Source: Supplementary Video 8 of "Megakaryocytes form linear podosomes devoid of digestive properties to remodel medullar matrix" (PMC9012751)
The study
The authors differentiate mouse bone marrow progenitors into megakaryocytes, the large cells that produce platelets, and plate them on matrix proteins. They examine podosomes, F-actin-rich structures that connect the cell to the extracellular matrix, at different stages of maturation, and ask what they are made of and what they do.

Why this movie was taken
It follows actin and matrix together in a live cell. The cells are mature megakaryocytes (lineage-negative C57BL/6 progenitors grown for 3 days with thrombopoietin) carrying lentiviral Lifeact-GFP, which marks F-actin (green). They sit on polymerised fibrillar collagen I (Horm collagen, 100 µg/ml) labelled with a fluorescent dye (shown red); yellow is where the two signals overlap. No inhibitor or crosslinking is mentioned for this movie. Single-panel confocal view of a small area, one frame every 29.8 s, 45 frames (about 22 min). No clock or scale bar is visible in the first and last frames.

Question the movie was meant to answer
How do the F-actin structures and the collagen fibres behave relative to each other over time?

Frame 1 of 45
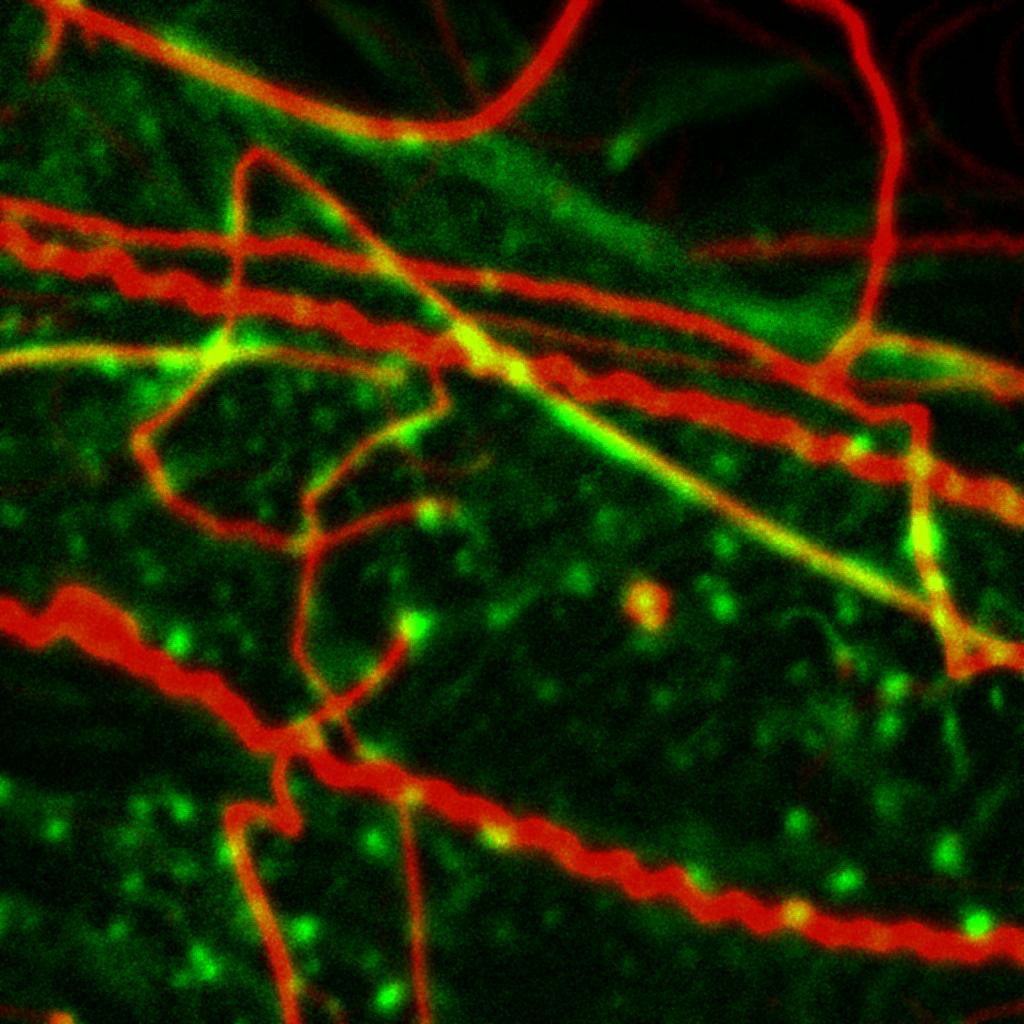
This is the underside of a mature megakaryocyte gripping fibrillar collagen I, with Lifeact marking its F-actin. In megakaryocytes generally, collagen is sensed through GPVI and integrin α2β1. On collagen I, dot podosomes (cores of branched actin ringed by talin, vinculin and actomyosin) are known to line up and fuse along fibres into linear podosomes, and the change is reversible. As these cells mature they lose Tks5 and much of their degradative ability, and are thought to remodel collagen by traction instead (PMC12364889). The movie tests whether actin merely sits on collagen or also moves, bends or degrades it.

The cell is already spread and engaged. Podosome-like actin puncta dot the membrane between fibres, while others sit on fibres or at their tips. F-actin also runs as elongated streaks along certain thin fibres, matching what the study calls linear podosomes. The most continuous streak lines a strikingly straight fibre, perhaps held taut, that lies well inside the cell: a fainter, diffuse actin band beyond it marks the cell's margin. The thicker fibres are wavy and carry only scattered actin spots; they may be slack or already buckled by cell contraction, but one frame cannot separate prior remodelling from how the gel polymerised.

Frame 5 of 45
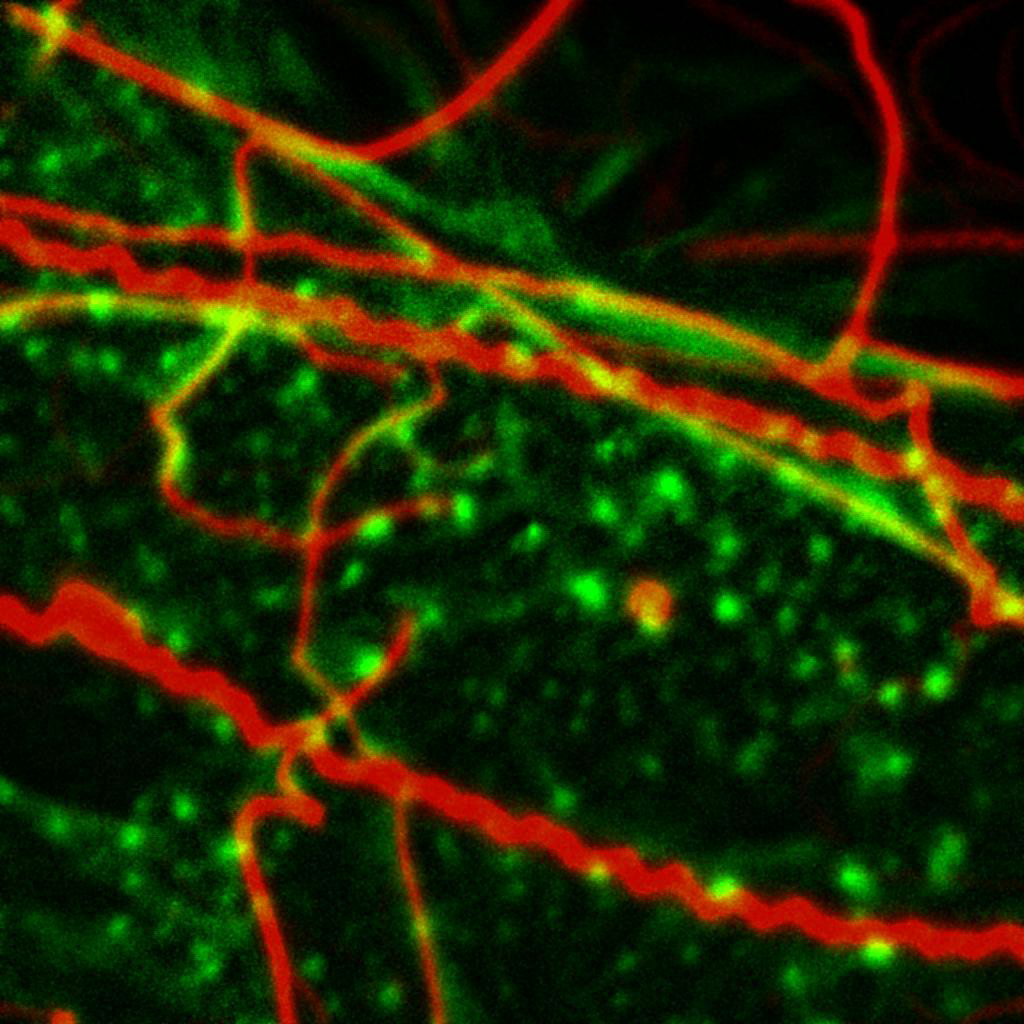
The megakaryocyte is now visibly moving collagen, so actin does more than decorate the fibres. Over about two minutes, the thin actin-lined fibre and its far junction are drawn sideways by more than twice the width of the neighbouring thick fibre, toward and partly across it. The smaller branched network's upper node shifts the same way, and the curved fibre near the cell border comes in from the opposite side until it meets the thin fibre's bend. The thick wavy fibres hardly move, which argues against stage drift and suggests their waviness is not changing under this load.

The cell's margin withdraws inward over the same two minutes, opposite to the thin fibre's travel, so a retracting edge cannot be what carries that fibre outward. The F-actin lining the fibre is the better candidate: a linear podosome pulling sideways through its collagen contacts, probably with actomyosin, although myosin is unlabelled and pushing by actin assembly is possible. Margin retraction could help bring in the curved border fibre. Lifeact along the thin fibre redistributes toward the far junction, meaning F-actin is reorganising as the fibre moves. Most free puncta turn over or shift, while a few persist; more are bright now, perhaps new podosome cores, though focus may contribute. No fibre has clearly been cut or lost.

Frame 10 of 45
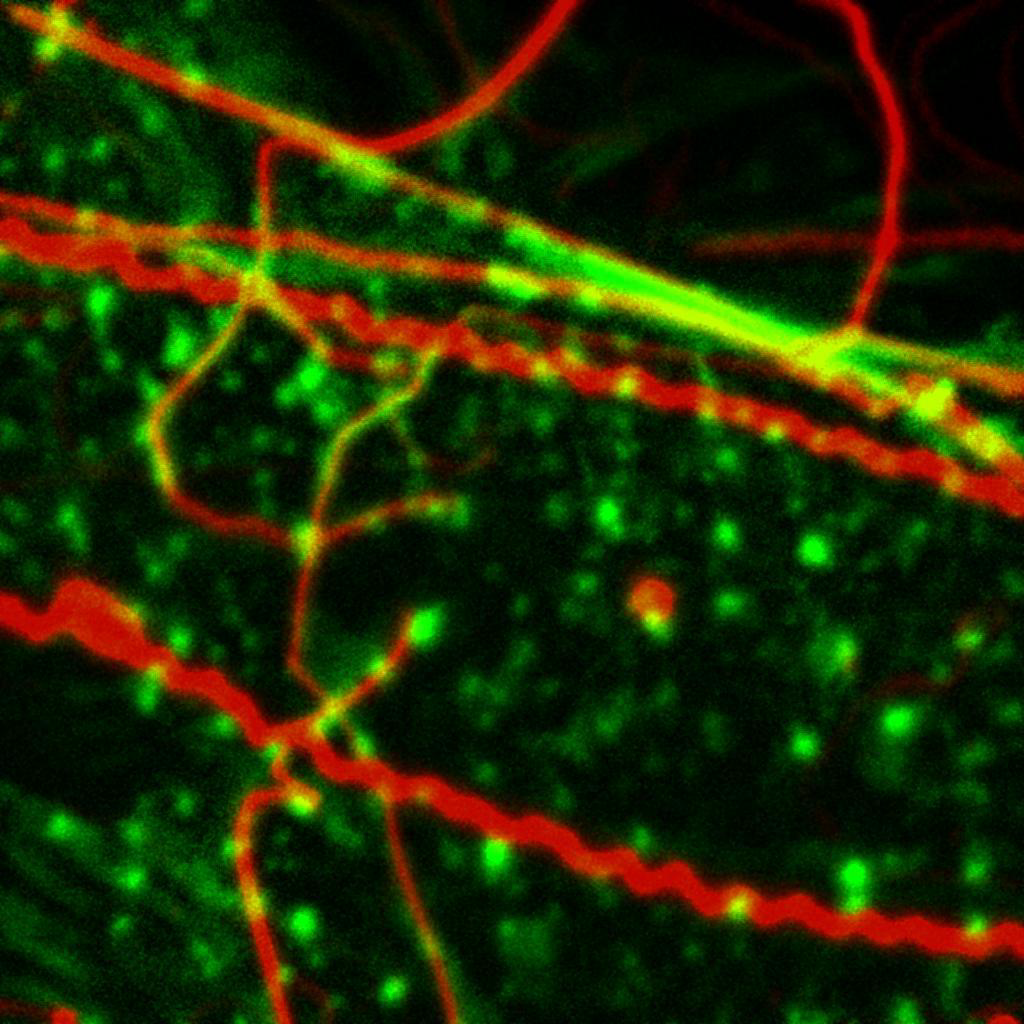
The megakaryocyte carries the thin fibre right across the thick wavy one and up against a second, smoother fibre, so several fibres lie briefly together. The thin fibre travels steadily, taking its far junction along, and slows only a little as it reaches the second fibre near the branch junction. The thick fibre stays wavy and nearly still, and so does the smooth one, so the thin fibre probably passes at a slightly different height and is not firmly linked to either.

The cell's margin keeps withdrawing until about three minutes into the movie, when the outward-moving fibre meets it; from then on the two advance together. Lifeact rises into a dense band here, between and along the fibres and just inside the margin. That fits a linear podosome thickening as load rises, but merging with the actin of the cell edge could look the same. At the left, the smaller network's node and another actin-lined fibre also cross the thick fibre.

Free puncta keep turning over nearby, though some hold their place with no labelled collagen beside them, so the persistence of one against the rounded collagen piece need not mean that collagen stabilises it. The fibres are displaced, with no clear sign of degradation.

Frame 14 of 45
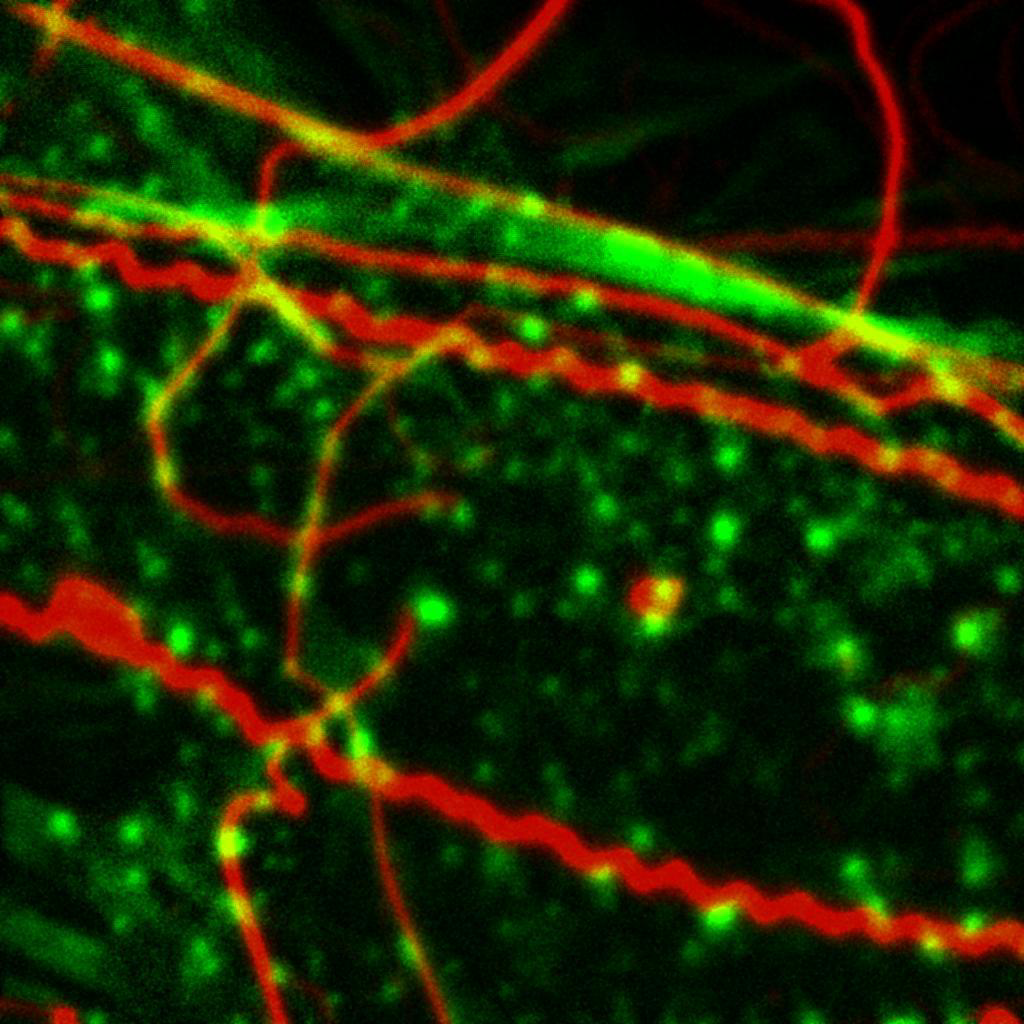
The megakaryocyte keeps carrying the thin fibre outward, past the smooth fibre it had just reached, so the bundle was a passing overlap. Within about a minute, Lifeact fades from much of the smooth inner fibre, leaving nearly bare collagen, while the dense band stays along the cell side of the thin one, now the outer fibre. A gap opens between them and the branch junction opens into a small loop. The inner fibre has hardly moved; it is the outer fibre that travels on in the direction it has taken from the start. Continued traction or an advancing actin-rich edge explains this more simply than elastic recoil, which would need an unseen resting position further out.

At the left crossing, F-actin builds up as the actin-lined fibre there is drawn further outward, suggesting that force is applied at more than one site.

Actin on the rounded collagen piece rises, then splits into two spots. The punctum at the short fibre's tip fades and returns at almost the same place, consistent with repeated podosome assembly at a collagen contact. No fibre is visibly cut.

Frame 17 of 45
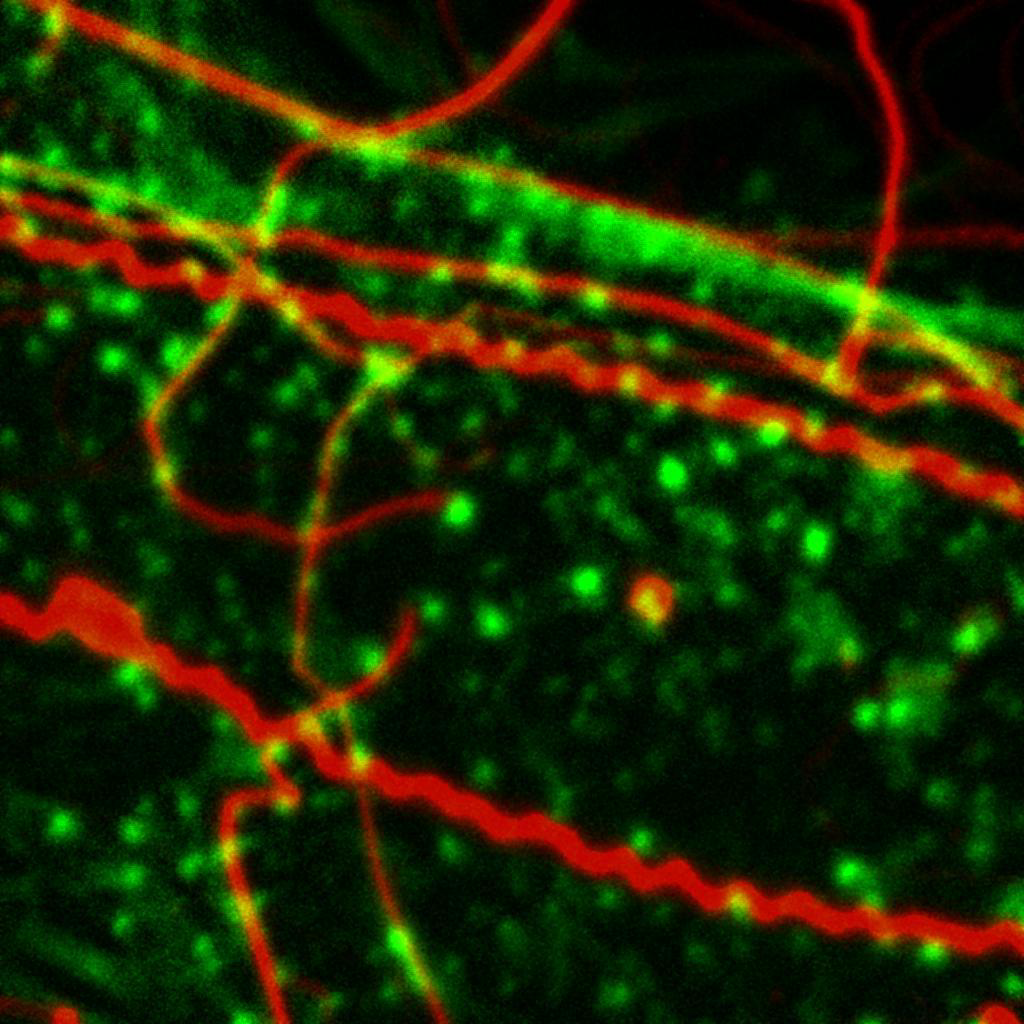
The megakaryocyte goes on moving the outer fibre rather than letting it go. Over about 90 seconds the fibre and its junction travel further outward, most of a thick fibre's width, in the same direction as the whole earlier sweep. The Lifeact band stays on the cell side of the fibre and trails it slightly, brightening and dimming before losing some density. An actin structure that follows just behind the collagen could be a linear podosome gripping it from below, or a cell edge pushing it; neither myosin nor force is measured. The loop widens as the outer fibre slides outward along the connecting branch, and the linking strand swings as its end is carried along.

Discrete actin spots now dot the inner fibre, and free puncta appear in the widening gap, so cell surface behind the moving fibre is forming podosome-like contacts. F-actin thins at the left crossing.

The short fibre's tip loses its punctum and regains only a faint one, while a bright one forms at the curved fibre's free tip. The thick fibres keep their shape, and no fibre is visibly cut.

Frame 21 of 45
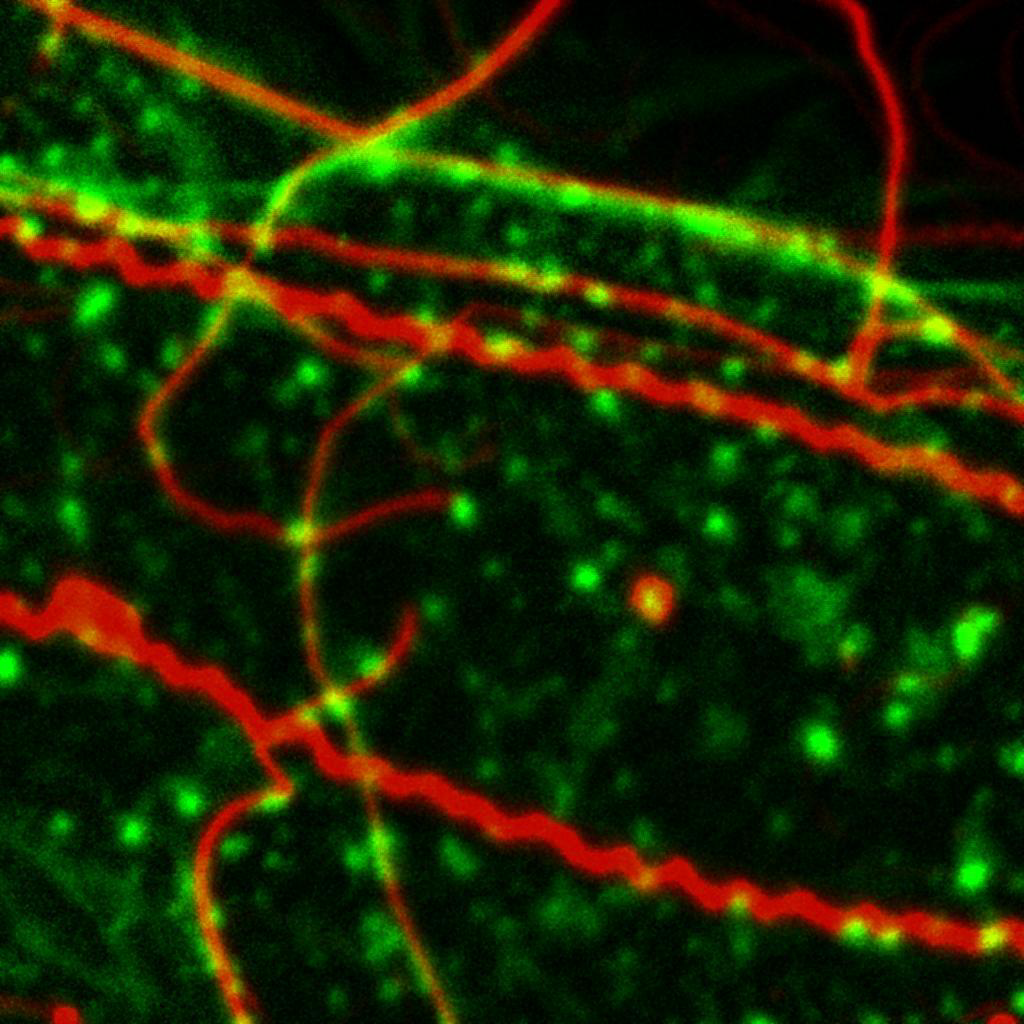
The megakaryocyte is now concentrating its F-actin onto the outer fibre as that fibre's outward travel slows. Over these two minutes, the diffuse Lifeact band narrows and moves closer until it follows the collagen, with local thickenings, and small puncta occupy the gap behind it. The fibre is bowing into an arch at the cell's margin, still actin-lined. Traction by a linear podosome or advance of the cell edge could each move it, and rising tension in the bent fibre may be what slows it.

Collagen is rearranging elsewhere too. The linking strand loses its sharp hook as Lifeact brightens along it and then partly fades, and the long branched fibre loses its lower kink and gains actin at its node. Probably local tension straightens both. The lower-left fibre bends sideways, dotted with actin.

At the loop, actin leaves the inner strand and a bright spot appears on the opposite one. The punctum at the curved fibre's tip persists. Most free puncta turn over, but a few away from labelled collagen persist just as long, so contact with a visible fibre is not required for a lasting site. No fibre is clearly cut.

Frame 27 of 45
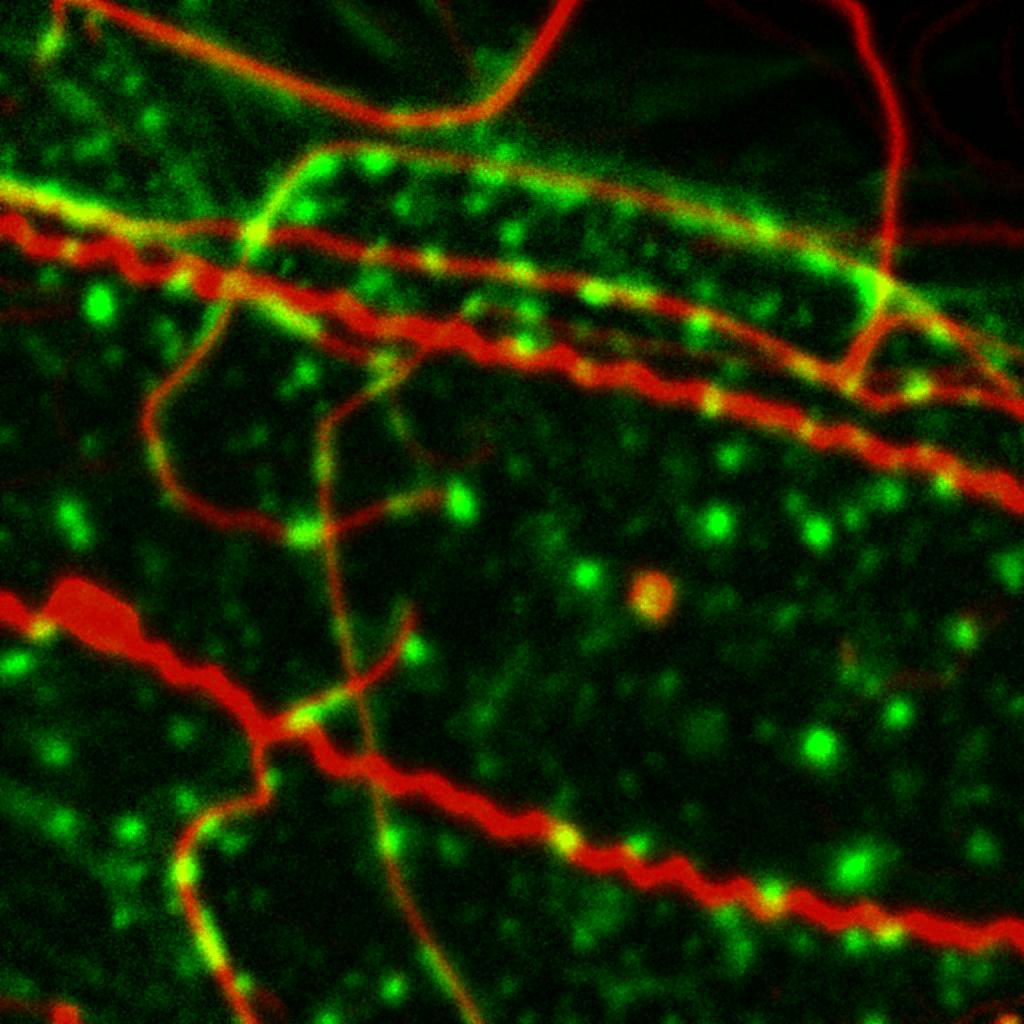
The megakaryocyte is losing its hold where the swept fibre, now an arch, met the curved fibre near the cell border, and the two part. For about a minute and a half they stay in contact, the border fibre held in a sharp inward point, then separate over the next minute or so. As they part, the border fibre springs outward and flattens into a nearly bare bend while the arch dips slightly inward. Opposite movements on parting suggest that the contact carried load. No free ends appear, so unhooking or loss of adhesion fits better than cutting.

Lifeact along the arch brightens unevenly, then thins, concentrating toward the loop. Small puncta fill the gap and distinct spots line the inner fibre, so podosome-like contacts persist behind the arch.

The long branched fibre also slides past the short fibre, while the actin spot stays behind on the short one, so that crossing was not firmly joined either. The lower-left fibre bows further sideways as F-actin gathers along it, suggesting local traction. Near the short fibre's tip a punctum flashes on, fades and returns within single frames.

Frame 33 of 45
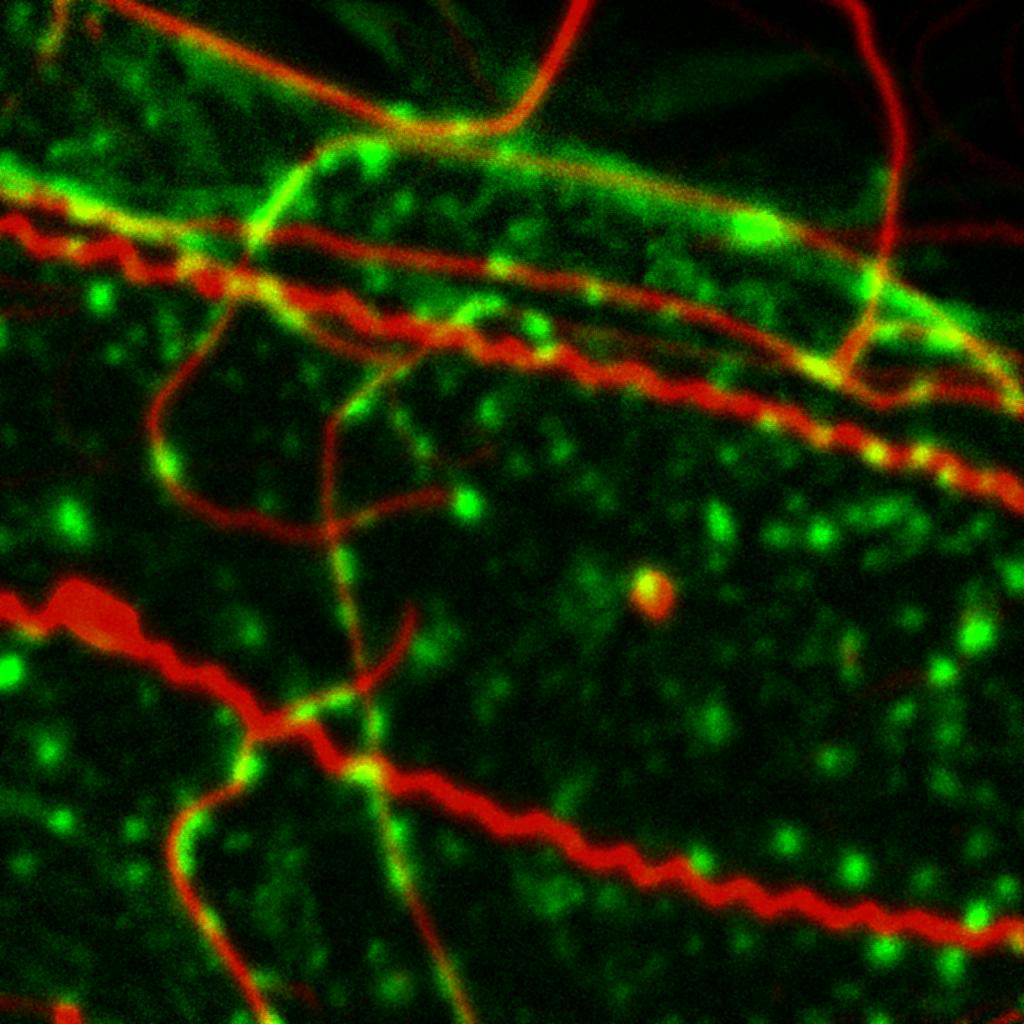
The megakaryocyte brings the curved border fibre and the actin-lined arch back into contact, so the parting was not a lasting loss of hold. Over roughly the first 90 seconds the arch shifts outward while the bare bend dips toward it. They then stay together, and F-actin appears at the contact, suggesting that the cell grips both fibres again. The arch comes to its furthest outward position about 15 minutes into the movie and then edges back.

Lifeact spreads behind the arch as a broad band and condenses into a bright thickening that persists beside it. This could be a new traction site, but a dense actin band on the cell side of an outward-moving fibre also fits pushing or edge advance. The inner fibre keeps only shifting spots, with its strongest actin near the loop.

Elsewhere, the actin left on the short fibre stays near the old crossing, so it does not depend on the long fibre that slid away. The curved fibre's tip punctum endures, while that near the short fibre's tip keeps flashing on and off. The lower-left fibre's upper kink softens and actin gathers near its branch point, suggesting altered local tension. The thick fibres stay wavy, and no fibre is visibly cut.

